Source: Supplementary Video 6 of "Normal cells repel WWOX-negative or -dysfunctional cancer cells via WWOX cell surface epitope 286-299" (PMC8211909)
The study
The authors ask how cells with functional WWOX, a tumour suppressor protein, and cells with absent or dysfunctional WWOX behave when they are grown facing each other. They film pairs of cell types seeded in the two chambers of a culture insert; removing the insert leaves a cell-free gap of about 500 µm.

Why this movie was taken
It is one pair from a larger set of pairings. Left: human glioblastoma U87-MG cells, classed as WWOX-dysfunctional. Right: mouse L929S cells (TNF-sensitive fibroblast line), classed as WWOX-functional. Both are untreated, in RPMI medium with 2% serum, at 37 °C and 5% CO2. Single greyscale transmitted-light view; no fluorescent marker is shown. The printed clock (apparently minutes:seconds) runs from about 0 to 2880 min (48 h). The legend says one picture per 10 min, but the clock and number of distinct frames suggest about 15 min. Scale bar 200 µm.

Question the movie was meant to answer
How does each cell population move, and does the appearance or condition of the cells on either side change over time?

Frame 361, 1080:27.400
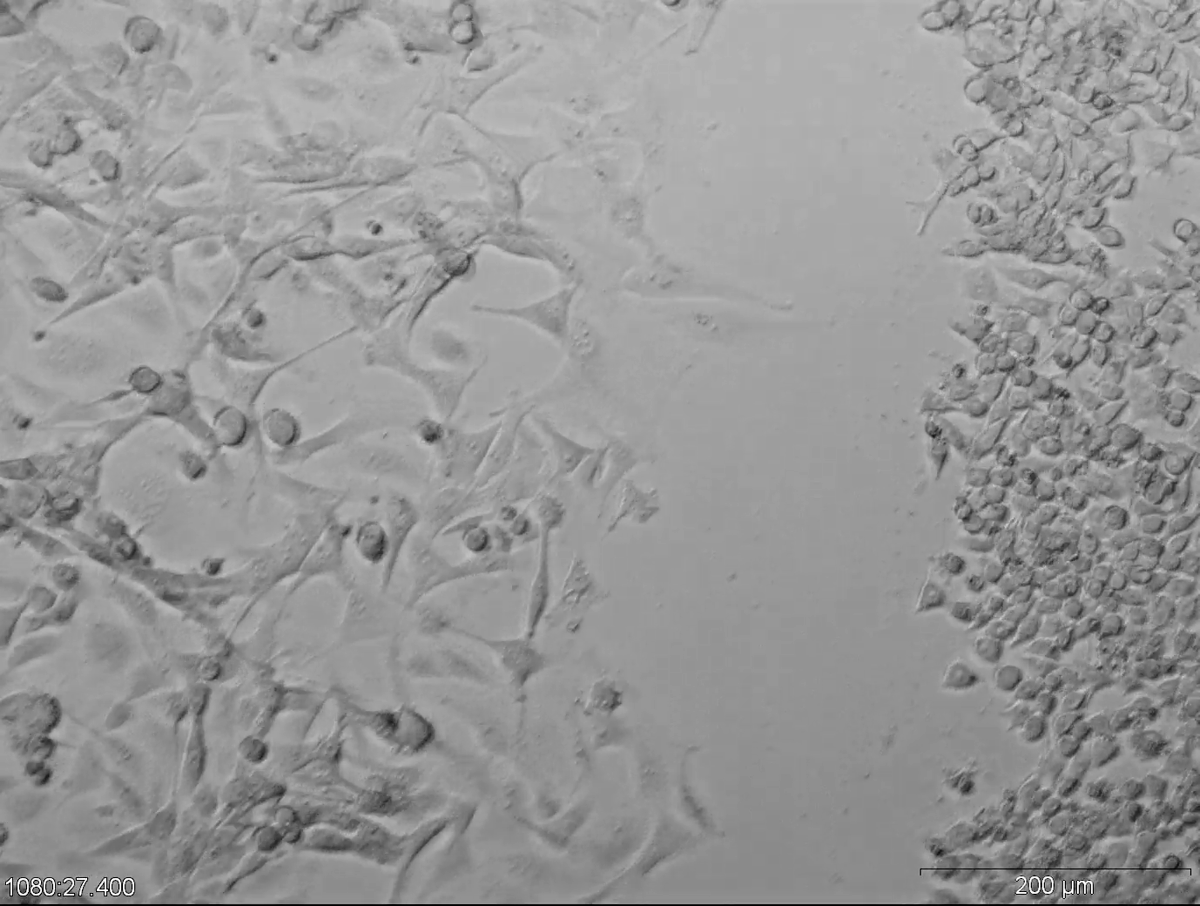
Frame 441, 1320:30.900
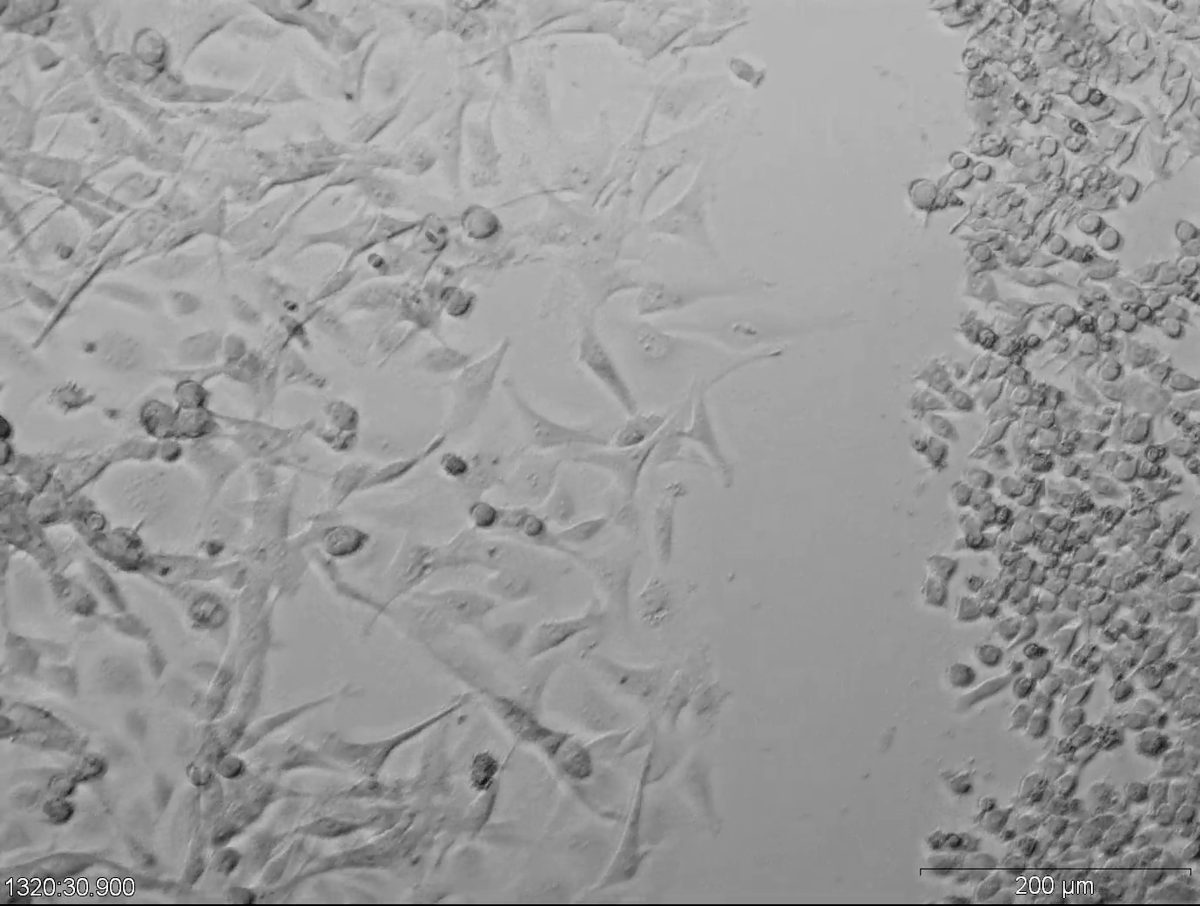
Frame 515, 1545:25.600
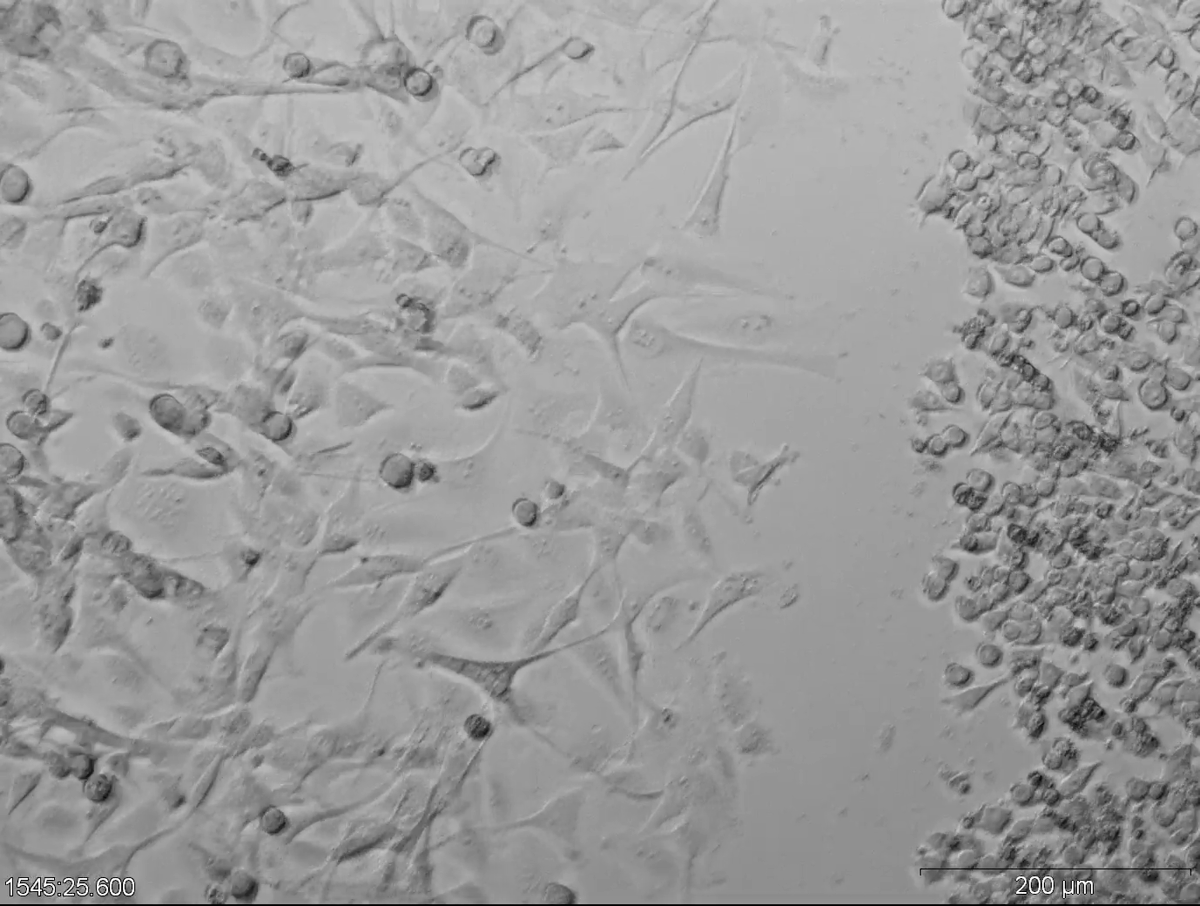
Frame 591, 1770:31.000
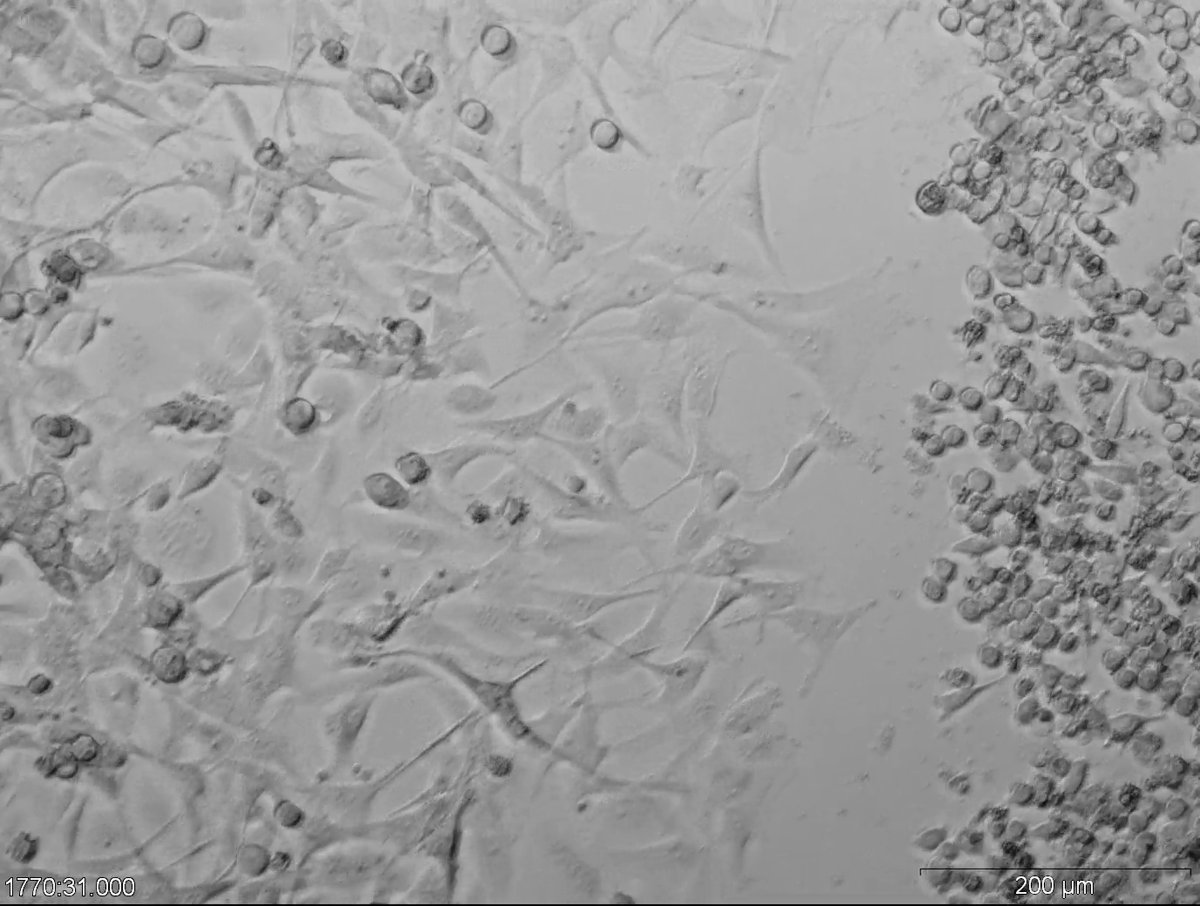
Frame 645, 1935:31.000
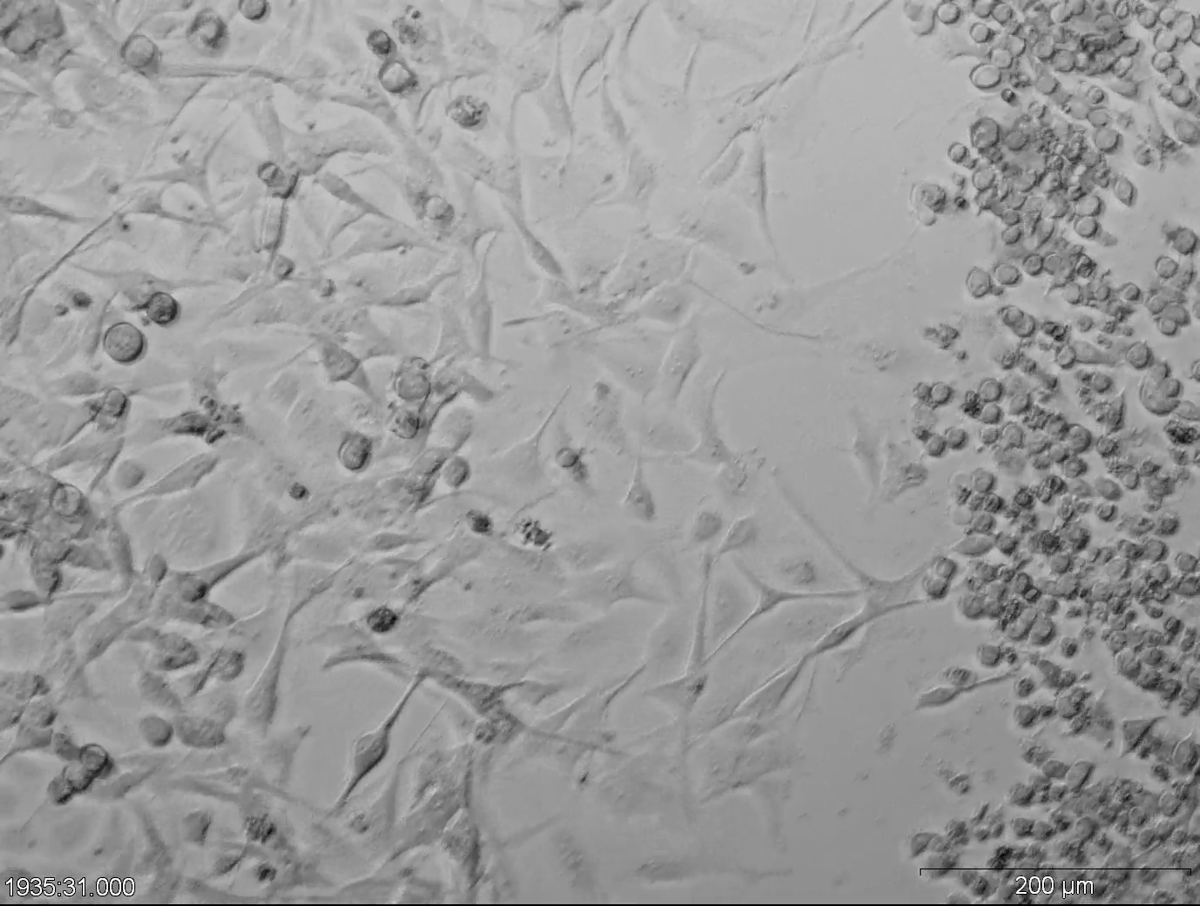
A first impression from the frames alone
The L929S sheet reverses from filling to rounding and separating before any visible U87-MG contact. Seen: the L929S sheet packs and looks polygonal until roughly frames 302-361. From about frames 385-441 more cells are rounded, dark and knobbly, and by frame 591 they lie apart throughout the sheet. The first apparent U87-MG contact comes only near frames 615-645. The change is not confined to the facing edge. Established: L929 cells are TNF-sensitive, and cells in a shared medium can affect each other through secreted factors. Inference: a factor accumulating to a threshold, nutrient or serum exhaustion at peak density, or a late stress response would each give this delayed turn. The reversal near peak packing makes crowding as attractive an explanation as U87-MG signalling.

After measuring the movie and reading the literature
Mouse cells die before tumour cells reach them
In one movie, a sheet of mouse fibroblasts facing human brain-tumour cells starts to look shrunken and knobbly hours before the tumour cells touch it; the paper already marks these dying cells, and the movie cannot show what kills them.

The tests that would identify the cause cannot be run on this material: there is no L929S-alone movie at matched density in 2% serum, no conditioned-medium test and no death dye. What follows describes one field of one movie.

The L929S sheet fills and, while still filling, begins to contain small, dark, knobbly cells. Close-ups show cells shrinking and breaking into granular remnants. Between 22 and 28 h, 38 of 40 L929S tiles had at least doubled their knobbly score and exceeded baseline noise, as did 10 of 40 U87-MG tiles, where the score stayed below 0.1%. The rise occurs at all depths and is not led by the facing edge: half-rise is 25.5 h at the front and about 21 h deeper. Clear U87-MG contact comes at about 31 h, possibly 29.5 h. Death-like change before contact is therefore supported; apoptosis is inferred.

Several results limit the reading. The sheet does not come apart before contact: only 14 of 40 tiles opened by more than 5 points by 26-29 h, and 14 did not open at all; most opening is later. Knobbly cells overlap with filling rather than follow it. Onset times are uncertain, because the onset rule also fires in 14 of 40 U87-MG tiles. With a looser threshold only 23 of 40 L929S tiles pass. Sharpness beside the sheet rose between 4 and 12 h, so focus or debris may add to the earliest rise, though not to the larger rise afterwards.

I first found that the score follows crowding. A follow-up showed the same correlation before the rise, and no correlation with fold rise, so this is mostly texture bias. Crowding is neither shown nor excluded; low serum is untested. No gradient from the U87-MG side was found, which a well-mixed secreted factor would also give.

The source paper contains the finding. Supplementary Fig. 4 stars dying L929S cells at 24 h with the gap open, Supplementary Table 1 codes apoptosis mainly in the inner region, and the text claims killing at a distance. Supplementary Fig. 3a11 shows L929S stationary. The nearest other paper, PMC6529460, reports L929 dying at a distance from MDA-MB-231, blocked by MIF antibody, and more death without serum. What remains is a time course for one movie, and a note that 'invaded to cause apoptosis' has the order wrong for the first deaths. Interest is low.

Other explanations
1. Low serum, nutrient loss or crowding without U87-MG (about 40%). For: 2% serum; no distance gradient; late score correlates with earlier cell cover (rho 0.66). Against, from my follow-up: the score already correlated with cover at 4-8 h (rho 0.66), before the rise, so much of this is texture bias. Fold rise does not follow cover (rho 0.03; -0.61 at a lower threshold, where dense tiles start high), although a partial correlation after early score remains (0.41, p = 0.008; tiles are not independent). My first crowding result is therefore not good evidence for crowding. Serum loss is untouched by this test.
2. Focus or illumination change (about 5% as the whole cause). For: gap sharpness rose between 4 and 12 h. Against: flat afterwards while the L929S score keeps rising; individual cells shrink and fragment; U87-MG score stays below 0.1%.
3. Contact killing as the trigger (under 5%): 38 of 40 tiles change before 28 h, contact ~29.5-31 h. It may add to later opening.
4. Mitotic rounding or shed debris: likely contributes smooth round cells; not excluded as part of the early rise, poor for persistent knobbly remnants.

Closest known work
Nearest opened: PMC8211909 (source), same movie and same dying cells marked at 24 h. PMC6529460 (opened, passages): L929 blebbing and apoptosis facing MDA-MB-231 from a distance in 2% serum, more without serum, none with MIF antibody; no apoptosis in MEF wild type against itself; L929 alone mentioned only for migration, data not shown. What is left as new is only a time course and depth measurement for one U87-MG/L929S movie. Abstracts only, not opened: PMC4984487 (glioblastoma-conditioned medium stresses neural progenitors), PMC4669746 and PMC5085711 (L929 death through TNFR1 or TNF), PMC2063124 (autocrine death at low serum in ovarian cancer cells). Searches: checks.

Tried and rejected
Coarse area mask saturated in the dense sheet and was replaced. Automatic U87-MG edge jumped at ~29 h, so contact was judged by eye. Wavefront from the facing edge: not found. Crowding as cause from tile correlation: weakened, because the correlation is present before the rise and fold rise shows none. Tile onset times: not specific, 14-22 of 40 U87-MG tiles also pass. At the lower threshold (0.05), L929S tiles passing the doubling-plus-SD test fall to 23 of 40, because dense tiles already start at 27% on average. Video 2 as a control: too many differences. Scale-bar reading failed; a check returned no output and was rerun as a check.

